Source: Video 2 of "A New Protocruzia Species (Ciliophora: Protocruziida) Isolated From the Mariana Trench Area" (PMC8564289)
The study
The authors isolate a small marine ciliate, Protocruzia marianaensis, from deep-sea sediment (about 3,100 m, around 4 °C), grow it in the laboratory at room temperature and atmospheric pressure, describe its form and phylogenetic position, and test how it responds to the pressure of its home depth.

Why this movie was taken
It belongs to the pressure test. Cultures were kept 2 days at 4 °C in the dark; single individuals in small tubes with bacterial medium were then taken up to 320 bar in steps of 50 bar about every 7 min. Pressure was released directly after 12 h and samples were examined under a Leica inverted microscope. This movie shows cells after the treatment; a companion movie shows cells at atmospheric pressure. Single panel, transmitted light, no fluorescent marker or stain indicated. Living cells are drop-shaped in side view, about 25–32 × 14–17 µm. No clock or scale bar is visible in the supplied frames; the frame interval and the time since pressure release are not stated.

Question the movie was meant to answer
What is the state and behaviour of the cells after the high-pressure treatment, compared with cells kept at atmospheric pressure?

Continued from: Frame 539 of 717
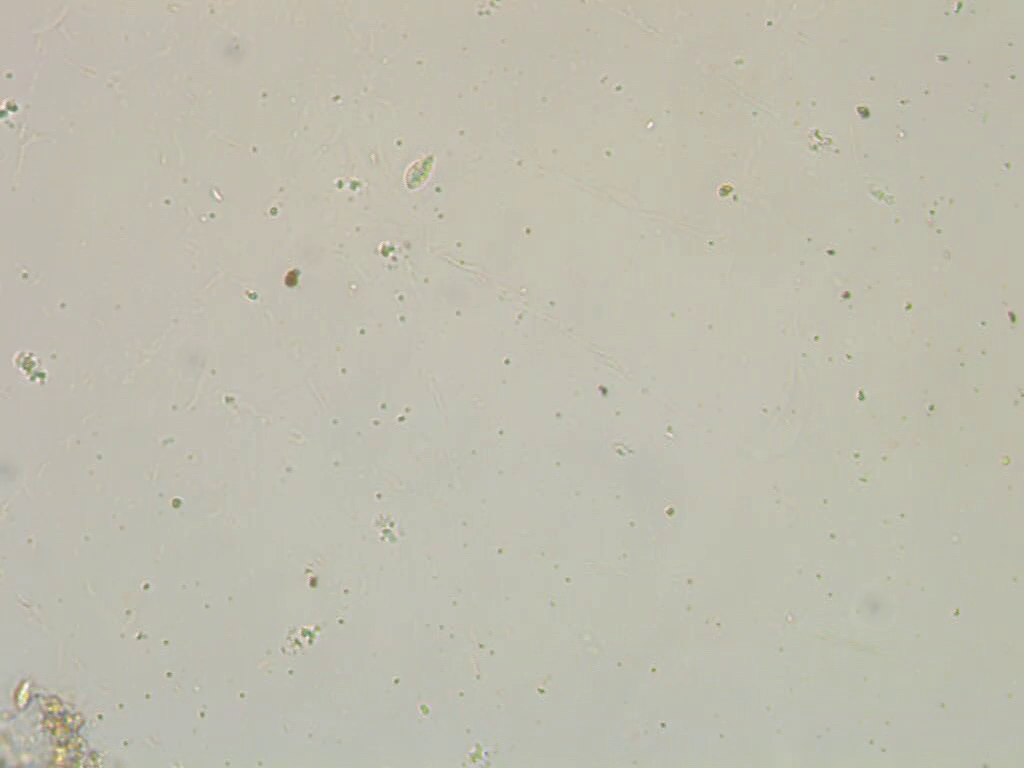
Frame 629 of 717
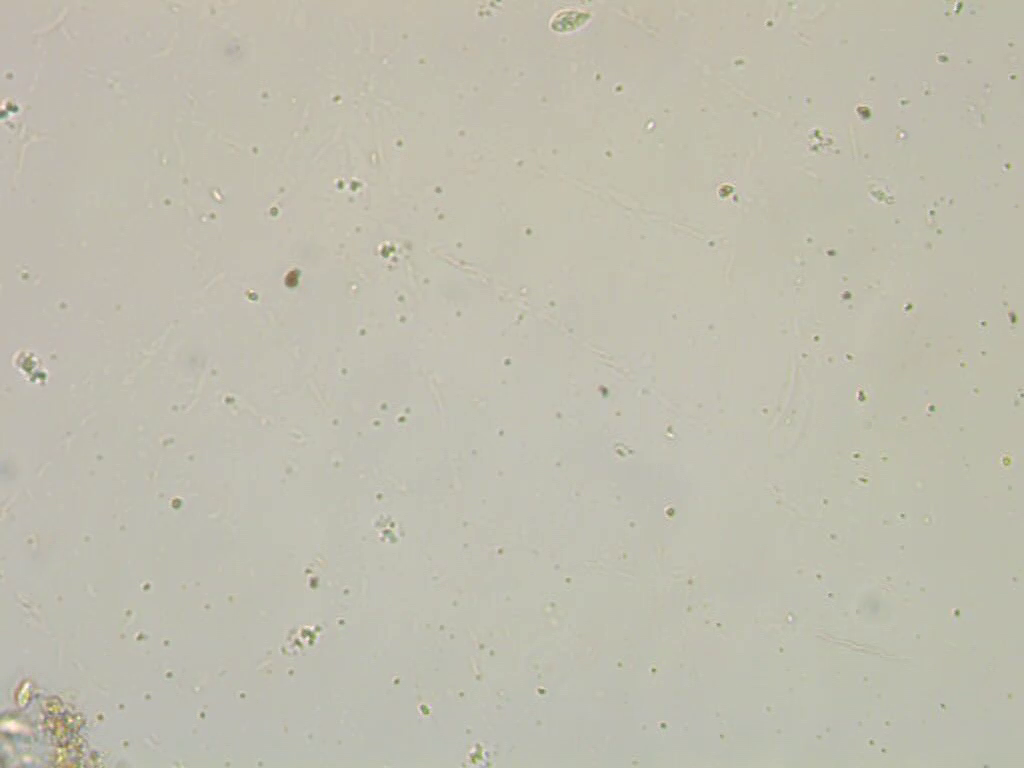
The remaining *Protocruzia* cell in the open repeats its cycle of run, braking, turn and renewed run, so this control of ciliary beating has persisted late into the recording. From near-rest it speeds up several-fold and covers some five body lengths in all. It then slows to about a quarter of a body length in one stretch while its long axis finishes swinging roughly 40° toward its new heading, and finally picks up again to over three times that pace.

The narrow end leads throughout, with no visible reversal. This turn therefore fits a temporary change in beat strength, or substrate grip, better than a back-up-and-turn avoidance response. The cell skirts a small clump just before slowing but does not visibly touch it, so a cue at short range is possible and a spontaneous turn equally so.

A pale, blurred, tapered body slides from the field edge into the large clump until its tip reaches the grains, which stay put, and then begins to pull back. Its steady advance makes it a motile cell rather than debris exposed by focus. It may be the one that left this clump at the start of the recording, or the faster cell returning.

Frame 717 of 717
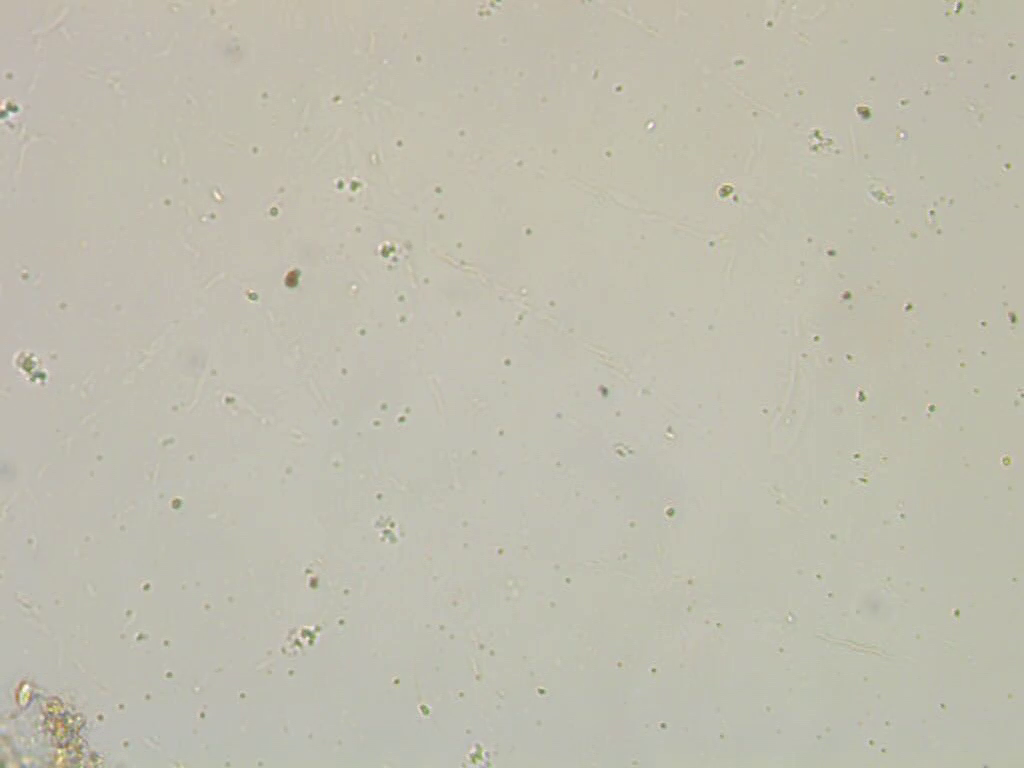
The last free *Protocruzia* cell swims out of view early in this interval: it crosses the field margin narrow end first, intact and still running, and does not return. The settled particles hold their places and no cell remnants are left behind, so its absence is departure and not lysis.

Within the large clump, the pale, tapered body draws its tip away from the grains, swings aside and slides toward the edge of view until it is gone by the end, while the neighbouring grains and a second, stationary pale body stay put. It is probably a motile cell probing the clump from outside the focal plane; too little of it is in view to tell backing from pivoting, or to identify it as the faster cell or a third one.

With no free cell left to follow, the movie adds no further behaviour. Overall, it shows intact individuals that glide, steer, occasionally back up and repeatedly restart after decompression, so ciliary motility and its control survived or recovered. It shows neither activity under pressure, feeding nor division.

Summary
*Protocruzia* moves by dynein-driven ciliary beating; steering probably comes from unequal beating between its sides, perhaps with some cilia gripping the substrate. Cilia are unresolved here, so displacement is the evidence. At frame 1, two intact, tapered cells are in open view after decompression. By frame 5 one glides about half a body length past settled particles, and by frame 51 both clearly travel. The faster cell slips back slightly and pivots near 77–85, arcs away by 133, makes a wide loop by 223 and circles by 313. Near 355 it stops, backs up by about a fifth of a body length and turns; it then runs out of view across the field margin near 435. The slower cell slows at particles and rounds a clump between 133 and 313, crosses that clump again between 449 and 539, repeats its run–brake–turn cycle by 629 and swims out near 643. A pale, out-of-focus body, probably a third motile cell, moves at the large clump in frames 1–45; it or another cell is there again from about 577 to 703. No cell rounds up or bursts. Frame interval is unknown, so only frame times can be given.

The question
Partly answered. After 12 h at 320 bar and direct release, the two cells that can be followed are alive, intact and motile: they glide narrow end first, steer independently and restart after slowing (frames 1–435 for the faster cell, 1–643 for the slower). Their later absence is departure, since both are seen crossing the field margin. In the companion movie at atmospheric pressure, cells have a similar shape and also glide in arcs, slow and turn. But they move faster per frame: five passes had median speeds of about 0.3–0.4 body lengths per frame, against about 0.12 and 0.05 for the two cells here. If both movies share a frame interval, which is not stated, the pressurised cells were about three to eight times slower. That could be residual pressure damage, but also temperature, crawling rather than swimming, or individual variation. Two or three motile individuals give no survival rate. Activity under pressure, feeding and division are not shown, and the movie cannot separate tolerance from recovery after release.

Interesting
First, the faster cell backs up briefly before two of its sharpest turns (about a tenth of a body length near frame 77, a fifth near 355), whereas other turns, including the slower cell's near 600, show no reversal. In *Paramecium* the avoidance reaction is graded, from a swing alone to a long retreat (PMC8208649); a similar calcium-driven system may have survived decompression. Confidence is high for the larger back-step, moderate for the smaller one and low for the mechanism. High-speed imaging of cilia, with altered external calcium, would test it.

Second, the two cells often curve in opposite senses (frames 85–449), and the slower one later bends both ways (449–539). The five tracked passes of atmospheric-pressure cells all turn overall in the faster cell's sense. Curving is therefore normal rather than pressure damage, while the slower cell's opposite bias may reflect which body side faces the substrate. Confidence is low, since few cells are seen and the passes may include the same individuals. Tracking many pressurised and control cells, noting which side faces down, would test it.

Third, the cells slow near or at some clumps and particles (133–313, 449–539) but also brake without visible contact (near 355). This could be browsing mixed with spontaneous turns. Confidence is moderate for the slowing and low for feeding. Fluorescent bacteria and inert beads would show whether contact, chemistry or ingestion matters.

